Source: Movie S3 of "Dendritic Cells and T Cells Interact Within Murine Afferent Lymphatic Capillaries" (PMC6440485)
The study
The authors use intravital microscopy of the ear skin of living mice to follow dendritic cells and T cells inside lymphatic capillaries during inflammation.

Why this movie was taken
To look at individual GFP+ cells, which the authors call "phagocytes", and T cells inside the vessels. The mice are hCD2-DsRed x Prox1-GFP, with ear skin inflamed by a contact hypersensitivity (CHS) response. T cells are red (DsRed). Lymphatic capillaries are green (Prox1-GFP); the GFP+ "phagocytes" are also green, so they share a colour with the vessel. Dendritic cells have no separate label here. Images are 3D reconstructions of Z-stacks, 15 s apart, played at 20 frames/s (300x real time). Scale bar 30 µm. The file opens with a title card; the clock, apparently h:mm:ss, reads 0:50:00 in the last usable frame. The legend says "movies", so there may be more than one clip, with the clock restarting; this is unsure.

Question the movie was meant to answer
How do GFP+ cells and T cells inside a lymphatic capillary behave over time, and what, if any, is the relation between them?

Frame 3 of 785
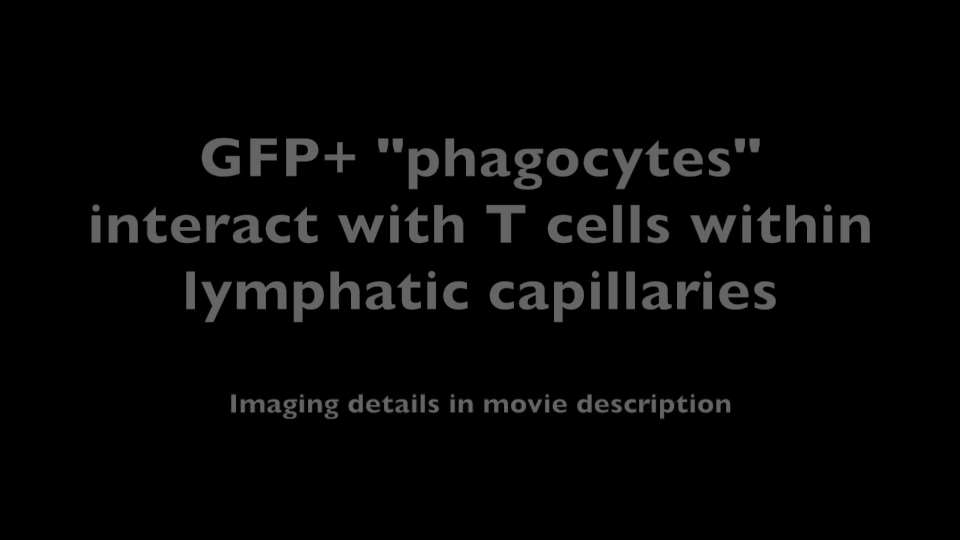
Lymphatic capillaries in the skin are blind-ended tubes of a single layer of endothelial cells, which take up fluid and leukocytes from the tissue and drain them toward the lymph node. Their endothelium depends on the transcription factor Prox1 for its identity, so Prox1-GFP outlines the vessel, while hCD2-DsRed marks the T cells. In other work, leukocytes enter through gaps between the endothelial cells, then often crawl along the inner wall, because flow in capillaries is slow, before being carried passively in larger collecting vessels. Contact hypersensitivity, a T cell-driven reaction to a hapten, brings many T cells into the skin and so increases the number that may leave by this route.

The experiment asks whether GFP+ cells in the lumen hold, meet or ignore these T cells. Those cells could be macrophages or dendritic cells that have engulfed GFP-bearing endothelial debris, or detached endothelial cells, or autofluorescent cells; the authors' quotation marks around "phagocytes" leave that identity open. Touching in a 3D projection could also be mere overlap, so lasting contact, or movement together, would be stronger evidence.

No tissue is visible yet: this frame is a title card, whose claim that the cells "interact" remains to be tested.

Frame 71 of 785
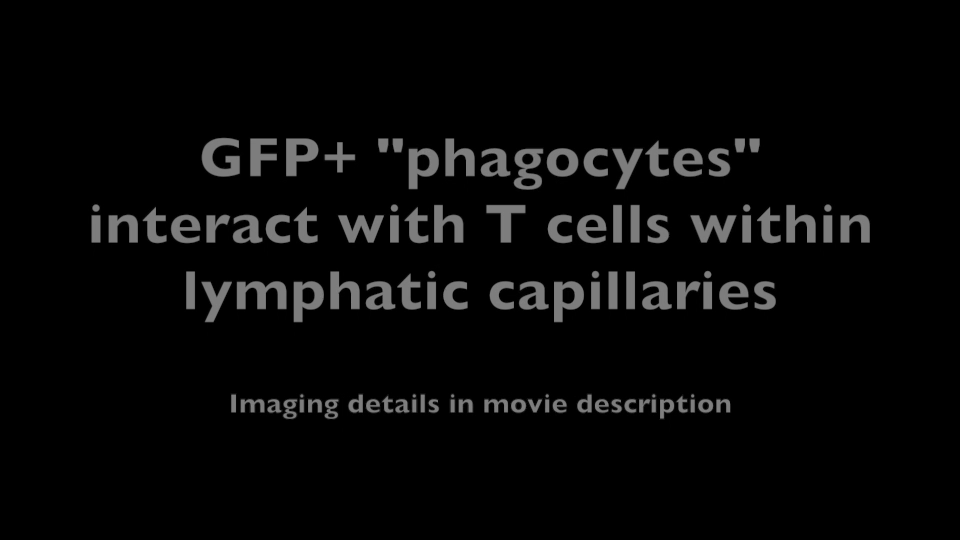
No cell or vessel has come into view yet: the title card still fills the frame and is now fading out, so this interval says nothing about how the GFP+ cells or T cells behave, and the claim that they interact stays untested.

When the tissue appears, the T cells' own motility will be the most useful guide. In other work, T cells inside lymphatic capillaries crawl along the endothelium at several micrometres per minute, so at 15 s per image a free T cell should shift by roughly a micrometre or two between images. A T cell that is being held by a GFP+ cell should instead slow, round up or circle around it for many minutes, whereas one that merely passes should keep its pace and direction. Slowing alone would not prove recognition of antigen, since adhesion to the vessel wall or crowding in a narrow lumen could also cause it.

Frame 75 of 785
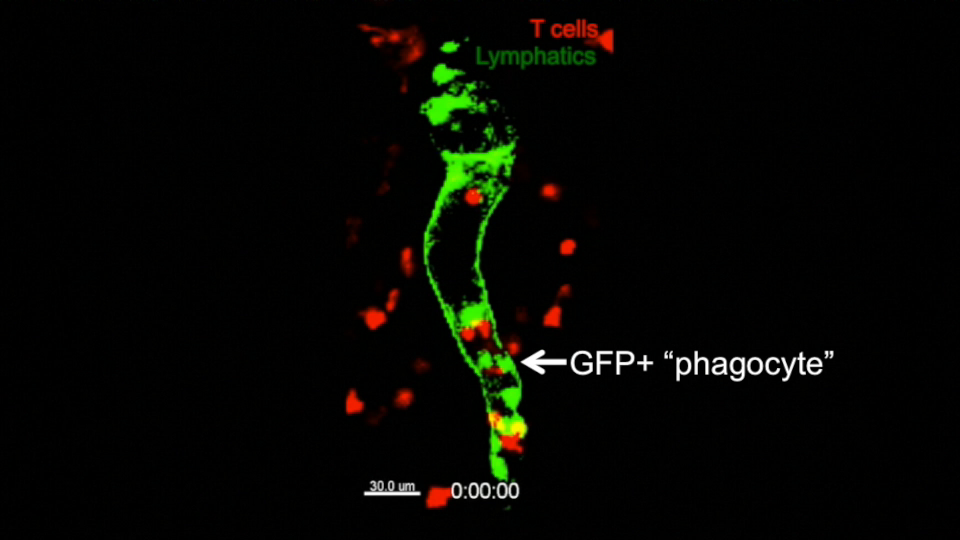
The inflamed skin holds T cells both around the lymphatic capillary and within its outline, as expected if a T cell response is under way and some cells are leaving by lymph. Prox1-GFP traces the endothelium as two thin walls with a dark lumen between them, roughly 20-30 µm across, wide enough for several T cells side by side.

T cells are unevenly spread inside: one lies alone in the wider part, the middle stretch is empty, and several sit in the narrower part beside compact GFP+ bodies, including near the arrowed "phagocyte". Their clustering fits adhesion to those cells, but narrowing or partial blockage of the lumen could also gather them. Some GFP+ bodies may be thick or folded endothelium rather than free cells. Where DsRed and GFP overlap, close contact, stacking in depth and autofluorescence remain possible.

This is time zero, so neither motion nor lasting contact can be judged yet.

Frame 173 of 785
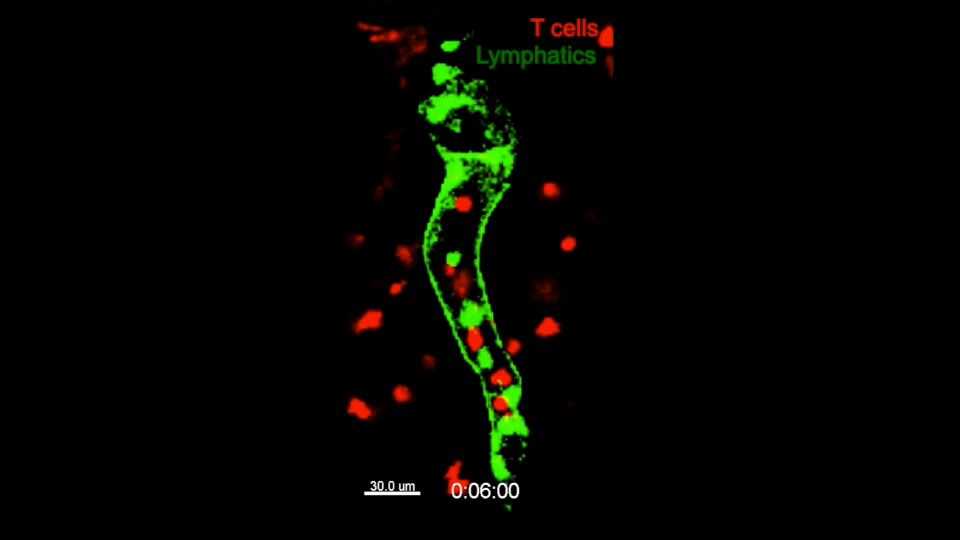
At least one GFP+ cell is motile inside the capillary. The arrowed "phagocyte" leaves its place by the wall after 0:45, slides onto the large GFP+ body at about 2:00, emerges beyond it by 4:20 and lies in the formerly empty lumen by 6:00. That is roughly 60 µm in about five minutes, or 10-12 µm/min, quick for a macrophage, and the passage can be followed in small steps apart from the overlap. T cells flank the large body at 3:30, and a small and a dimmer one trail the moving cell at 6:00, which suggests shared travel but not yet adhesion.

Bulk flow alone fits poorly, because the lone T cell in the wider part creeps only about 7 µm, the opposite way. Beside it, a second, fainter GFP+ body becomes visible against the wall; it may be settling there or coming into the imaged depth. Crawling is the likelier motor for the travelling cell, although local pulses or pulling by T cells remain possible. This passage also weakens the idea of complete blockage.

The other main GFP+ bodies stay put, so they may be thickened endothelium or attached cells. Lower down, T cells rearrange around them and the earlier overlap largely disappears, suggesting stacking or brief contact rather than T cells containing GFP.

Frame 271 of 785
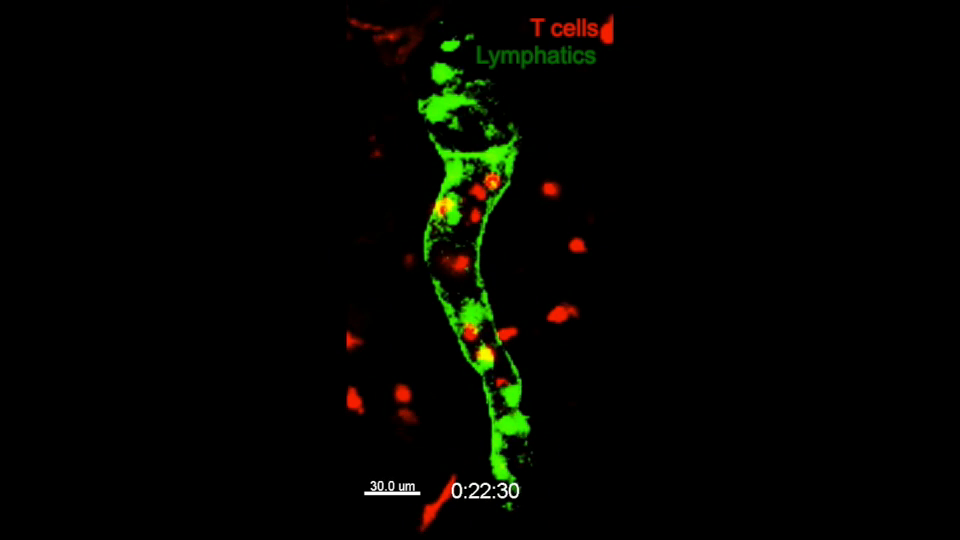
The motile GFP+ cell slows and settles among T cells. It reaches the wall by about 7:30, then shifts only about 20 µm toward the wider part by 22:30, little more than 1 µm/min, and by then abuts the fainter, stationary GFP+ body there. One or more T cells flank it throughout and change sides, which favours adhesive contact over chance passing. The strong overlap with DsRed is mostly not on this cell: from about 15:40 it lies on the stationary body, and covers both only around 18:00 to 19:40. T cells therefore hold to the two alike, or to the wall behind them.

The previously lone T cell keeps within about 10 µm until 17:00, beside the stationary body, before edging toward the transverse band, so arrest does not require the motile cell. T cells also linger beside the large fixed body and around the small one below it, which one T cell overlaps at about 10:00 and again at 22:30, so repeated or sustained contact is likelier than brief passing.

Between 13:40 and 16:20 an elongated dermal T cell reaches the wall, straddles it and comes to lie within the outline, where it merges with a T cell near the large body. This is probably entry, though passage above or below the vessel is not excluded. Antigen recognition, shared adhesion to endothelium and uptake of T cells remain untested.

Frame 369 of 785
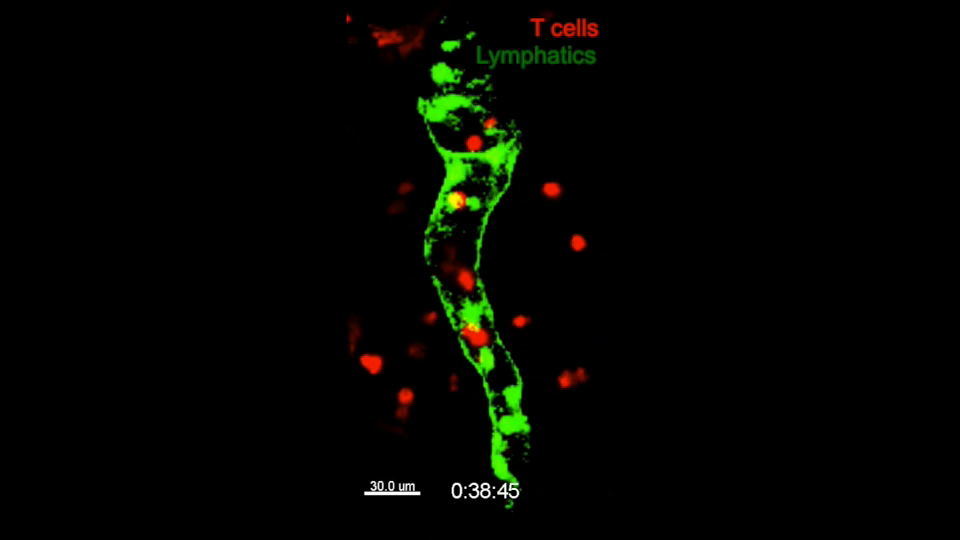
The travelled GFP+ cell and the T cells now exchange places instead of keeping fixed pairings. Between 23:00 and 24:20 one of the two abutting GFP+ bodies elongates and pulls away across the lumen, until its centre lies roughly 10 µm from its neighbour's. The neighbour keeps the place it has held since about 6:00, so the mover is probably the travelled cell, although the two had merged before. No T cell leaves with it: T cell overlap stays on the neighbour at 25:00, shifts to the mover between 27:20 and 33:30, and returns to the neighbour by 38:45. Two or more T cells also stay between the large fixed body and the small one below it. This favours repeated, reversible adhesion over engulfment.

Not all T cells are held: one passes the transverse GFP band by 30:45, and others leave the cluster, so that band is probably a fold or incomplete barrier.

Two T cells outside the vessel also barely move, so slowing alone is weak evidence of capture. Two further T cells, one behind the other, cross the narrow part just above the large body between about 31:00 and 37:00, each going from dermis on one side to dermis on the other in three to four minutes. Passage above or below the vessel explains this more simply than crossing two endothelial walls, so some overlap here is only projection.

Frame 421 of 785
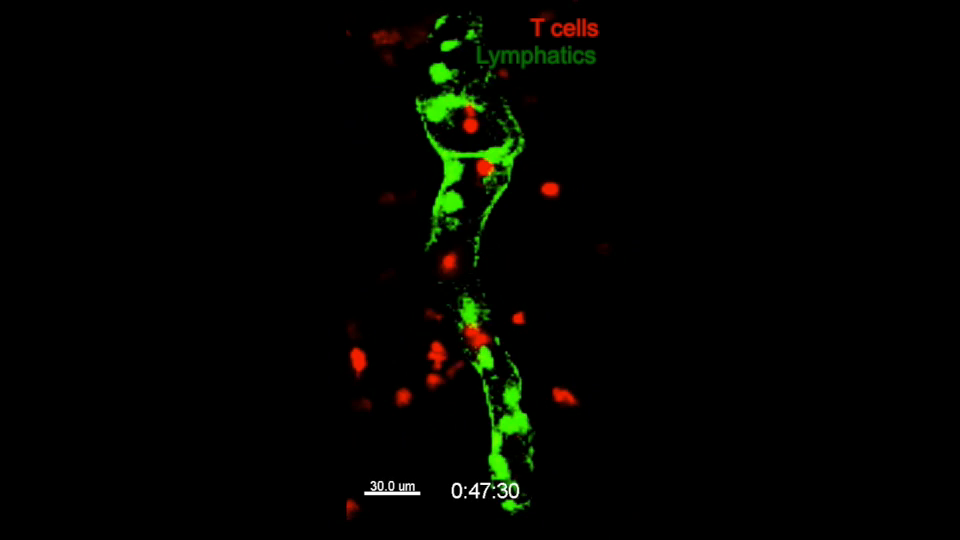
The pair in the wider part becomes mobile again. A T cell overlapping the GFP+ body at the wall slips across at about 42:15 to its neighbour, the probable travelled cell, and stays pressed against its far side for two minutes with little movement of either. At 44:20 to 44:40 both leave together: the GFP+ cell shifts about 10 µm toward the opposite wall and the band by 45:00, and the T cell passes it, covering roughly 27 µm in one minute to reach the band at 45:20. The body by the wall stays put, so it is probably attached. A second joint departure strengthens the case for adhesion, with the T cell ahead once they move.

At the band the T cell overlaps GFP until about 47:00 and then falls back with little overlap, so they may have parted. From 45:20 the GFP+ cell can no longer be told from the band.

Lower down, two T cells remain between the large body and the small one, shifting which they overlap, while a third approaches and then backs away, which argues against steady flow. The wall missing there at 47:30 thins over the preceding minutes and probably left the imaged depth rather than opened.

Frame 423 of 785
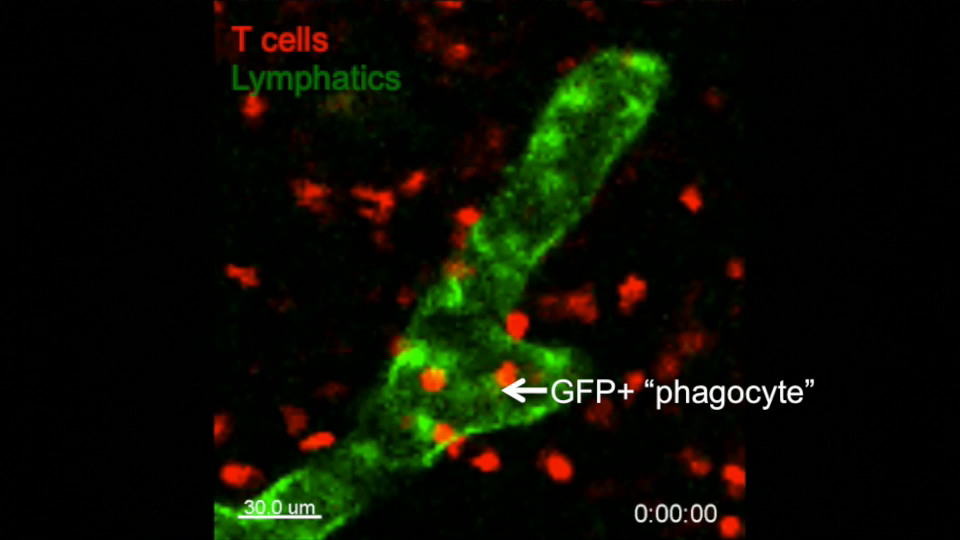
The movie now restarts at 0:00:00 on a different capillary, so this is a second example and not a response of the first vessel; whether the earlier pair parted stays unresolved.

This lymphatic has a rounded, apparently blind end, the kind of initial segment where fluid and cells enter in other work, and a side pouch or short branch below a narrower stretch. Inflamed dermis around it holds many T cells, several irregular or elongated as expected of crawling cells. The blind end contains almost none, while a few rounder ones lie within the outline near the pouch, with two or three overlapping GFP. They may have entered there or gathered by adhesion.

Here Prox1-GFP covers the vessel's whole face, so overlap with a T cell could simply be endothelium above or below it. The arrowed "phagocyte" is barely distinct from that wall and adjoins a T cell; only shared movement would make contact convincing.

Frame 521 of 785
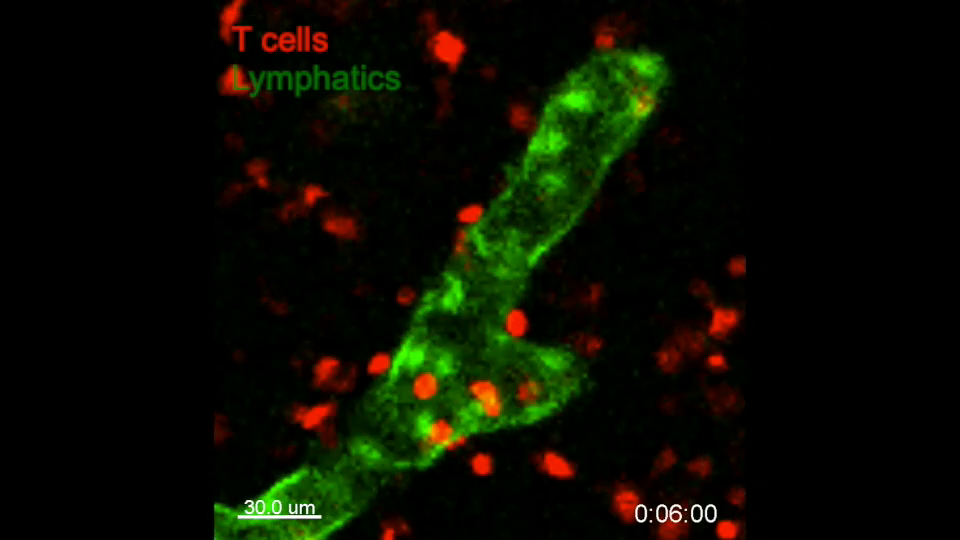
A GFP+ cell moves within the pouch in company with T cells, although it is only a little brighter than the endothelium above and below it. The arrowed "phagocyte" is diffuse at first, condenses into a compact body by about 1:20 and shifts some 9 µm toward the lower wall by 6:00, 1-2 µm/min, while the brighter patches of the wall stay fixed. The T cell beside it keeps close, and a second one apparently comes over from the lower wall and overlaps it by 5:00, so contact is gained as well as kept. Endothelium may add to the overlap.

A neighbouring T cell moves about 10 µm toward another beside the lower wall by 3:30, then most of the way back, which fits crawling rather than steady drainage. A T cell rounded against the outer wall at the pouch's notch hardly moves, so slowness does not require a "phagocyte".

An elongated T cell crosses the outline of the blind segment between about 1:30 and 4:00, then turns and follows the far wall toward the tip by 5:20, faint there at 6:00. Keeping to the wall suggests that the vessel guides it, but whether it crawls inside or along the outer face is not resolved.

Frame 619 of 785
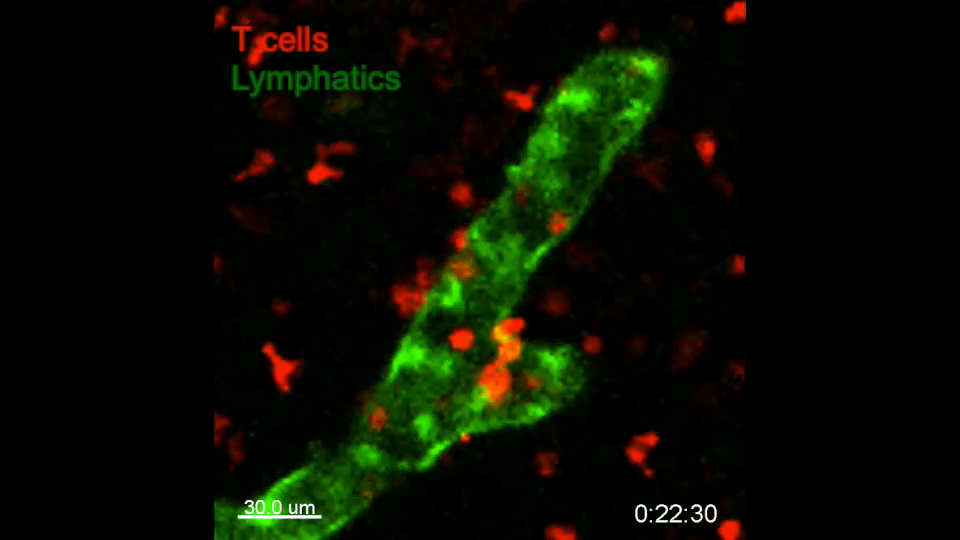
T cells gather around the mobile GFP+ cell and stay with it, firmer evidence of contact than before. The GFP+ cell keeps to the lower part of the pouch, netting about 1 µm/min or less, and between 14:00 and 22:30 a T cell lies within about 5 µm of its centre in every image, although only about a third of the pouch is that close to one. About four T cells are bunched there by 14:00, two or three remain together to 19:45, and by 22:30 they form a chain shifted roughly 10 µm toward the notch; the GFP+ cell shifts some 5 µm the same way after 20:40. A GFP+ spot near the lower wall never moves, so it is probably endothelium or an attached cell.

T cells also join from the dermis. One turns toward the pouch's lower wall at 6:20, sits astride it from about 7:20, is pinched in two parts at 10:20 to 11:00 and lies inside by 12:00. Stalling and squeezing at the wall make true entry likelier than passage above or below. The T cell outside the notch begins to spread over the wall at 22:00.

Holding is reversible: one T cell seems to leave the cluster, overlaps bright wall at 16:45 and is free in the lumen by 19:45. In the blind segment, apparently one T cell moves some 45 µm away from the tip between 11:30 and 22:30, consistent with crawling.

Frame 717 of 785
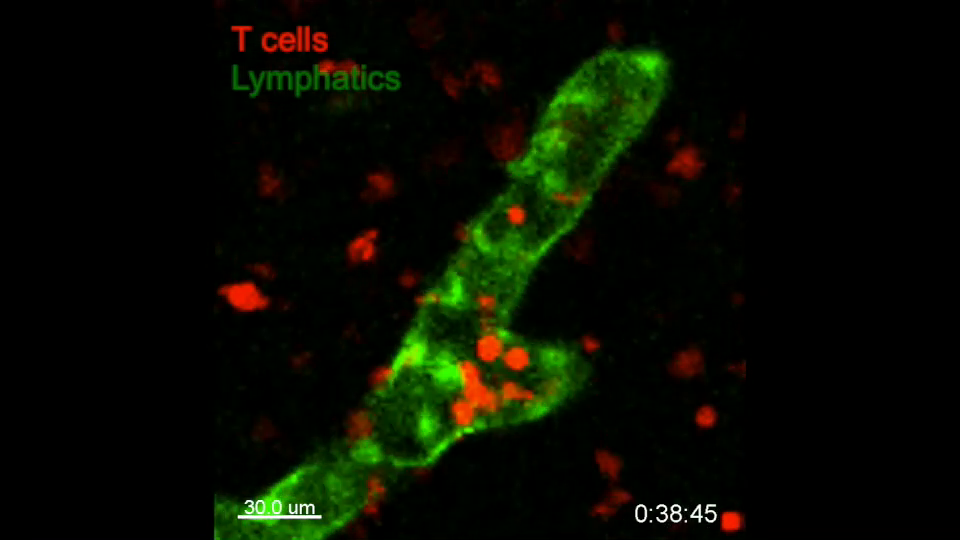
The GFP+ cell and the T cells loosen, then meet again at the mouth of the pouch. The GFP+ cell stays beside the cluster until about 28:00, when the T cells spread into single cells, and moves some 7 µm to the fixed spot near the lower wall by 30:00 with several T cells alongside. Between about 30:30 and 32:30 it is hard to tell from its surroundings; by 33:20 a compact GFP+ body, probably the same cell, lies at the mouth of the pouch with T cells against its edge. They regather there by 36:00, and by 38:45 GFP+ cell and T cell chain have both shifted toward the main lumen, the GFP+ cell by about 13 µm. Reunion during movement favours repeated adhesion, or shared attraction to one place, over permanent trapping.

The T cell at the notch probably enters the vessel: it overlaps the wall from 22:40 to 28:40 and lies inside the pouch by 29:20. GFP there is no brighter during the overlap than before or after, so the overlap is with endothelium. Six or seven T cells are now visible in place of about five, which fits such arrivals, though some may have risen from another depth.

Two round T cells near the notch stay together without obvious GFP, so T cell-T cell or endothelial adhesion may also hold the group. In the blind segment, T cells shift back and forth, again fitting crawling rather than steady drainage.

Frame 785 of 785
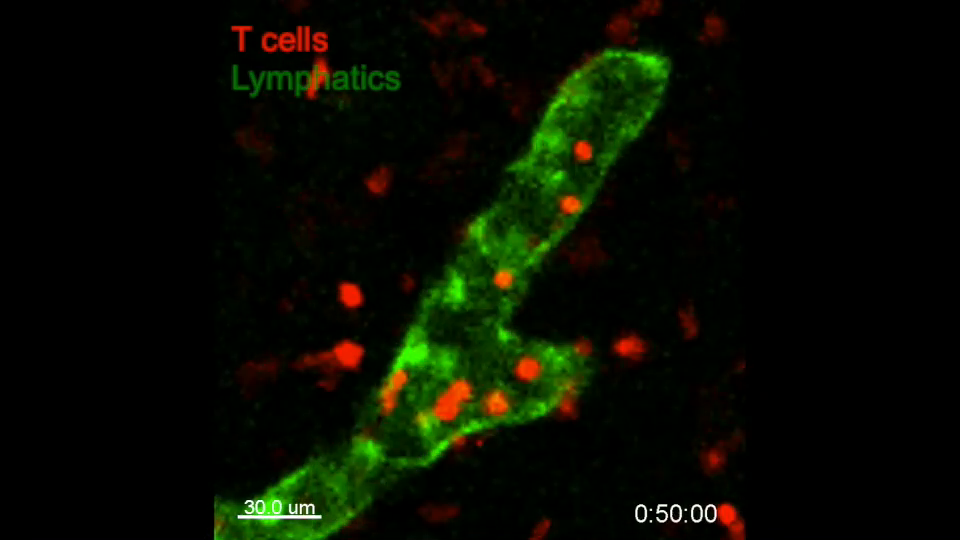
The GFP+ cell moves on, draws away from the T cells and is lost, and the cluster disperses. It lies beside the far wall at 40:00, comes back about 12 µm by 41:20, roughly 9 µm/min, and is flanked or overlapped by T cells until about 44:00 as they shift together into the main lumen. It then continues away from the pouch at 3-4 µm/min, dims and cannot be followed after about 47:00, by when the T cells are mostly single. Dispersal and departure coincide, but neither is shown to cause the other. T cells also touch the fixed spot near the lower wall between 45:20 and 48:00.

A dermal T cell reaches the pouch's lower wall at 45:00, is drawn out with its tip in the wall, and withdraws by 48:00. As it came from outside, this looks like failed entry or probing, not exit.

Three T cells barely move for about seven minutes, two in the pouch and one in the narrow stretch, without a distinct GFP+ body, so capture is not needed for arrest. The one in the narrow stretch had come from the pouch mouth after 39:00. Beyond it, one T cell moves about 26 µm toward the blind tip between 42:00 and 47:00, then part of the way back, and another creeps roughly 12 µm, against expected drainage, which fits crawling.

Overall, both vessels show a GFP+ cell moving in changing company of T cells; cell identity, antigen recognition and any effect on T cell exit remain untested.

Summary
Inflamed skin drains leukocytes through blind-ended capillaries of Prox1-GFP+ endothelium, and here T cells mostly crawl, pause and adhere inside them rather than being swept along, as reported in other work (PMC8161367).

In the first capillary, a GFP+ cell left the wall after 0:45 and travelled about 60 µm by 6:00, with T cells trailing it. It then slowed to little more than 1 µm/min and settled among T cells beside a stationary GFP+ body by 22:30, from which it probably pulled away again at 23:00 to 24:20. T cells exchanged places between the two, and a GFP+ cell and a T cell left together at about 44:30. They may have parted by 47:30.

In the second capillary, the arrowed GFP+ cell, only slightly brighter than the wall, moved through a side pouch. T cells gathered round it by 14:00, spread by 28:00, regrouped with it by 36:00-38:45 and were mostly single again by 48:00, after it had drawn away and faded. Meanwhile T cells probably entered from the dermis, one through the pouch's lower wall (7:20-12:00) and one at the notch (22:40-29:20).

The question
The movie answers this in good part. In each vessel at least one GFP+ cell is motile, and T cells flank it, change sides, leave and return. In the second vessel a T cell lay within about 5 µm of its centre in about 80% of images up to 47:00, against 45-61% when the same path is compared with T cells at other times. This supports repeated, reversible contact, probably adhesive, though shared attraction to the same places is possible.

The limits are depth overlap, a merger of two GFP+ bodies in the first vessel, and a stretch at about 30:30-32:30 in the second when the cell is hard to follow. Other GFP+ bodies stay fixed and may be endothelium, and some T cells pause without a GFP+ partner. Antigen recognition, engulfment, the identity of the GFP+ cells and any effect on T cell exit are not shown.

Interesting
1. T cells move up the vessel: the blind segment is nearly empty at 6:00 but holds two at 50:00, one having moved about 26 µm toward the tip in five minutes. A third, in the narrow stretch, had come from the pouch. They may search the vessel before leaving. The movement is clear, its purpose a guess. Photoconverting single T cells and measuring flow with a tracer would test this.

2. T cells stall and squeeze at the pouch wall: two probably enter, and a third touches the wall and withdraws. The pouch may be a preferred entry site, which would help to explain why T cells gather there. Entry is likely, but a projection cannot prove it. Single optical slices with junction and CCL21 staining would help.

3. The GFP+ cells switch between about 1 and 9-12 µm/min, often slow among T cells. T cells could restrain them, or they could attach to endothelium. The change of speed is likely, though the tracks have gaps. Depleting T cells and adding macrophage, dendritic and endothelial markers would separate these.

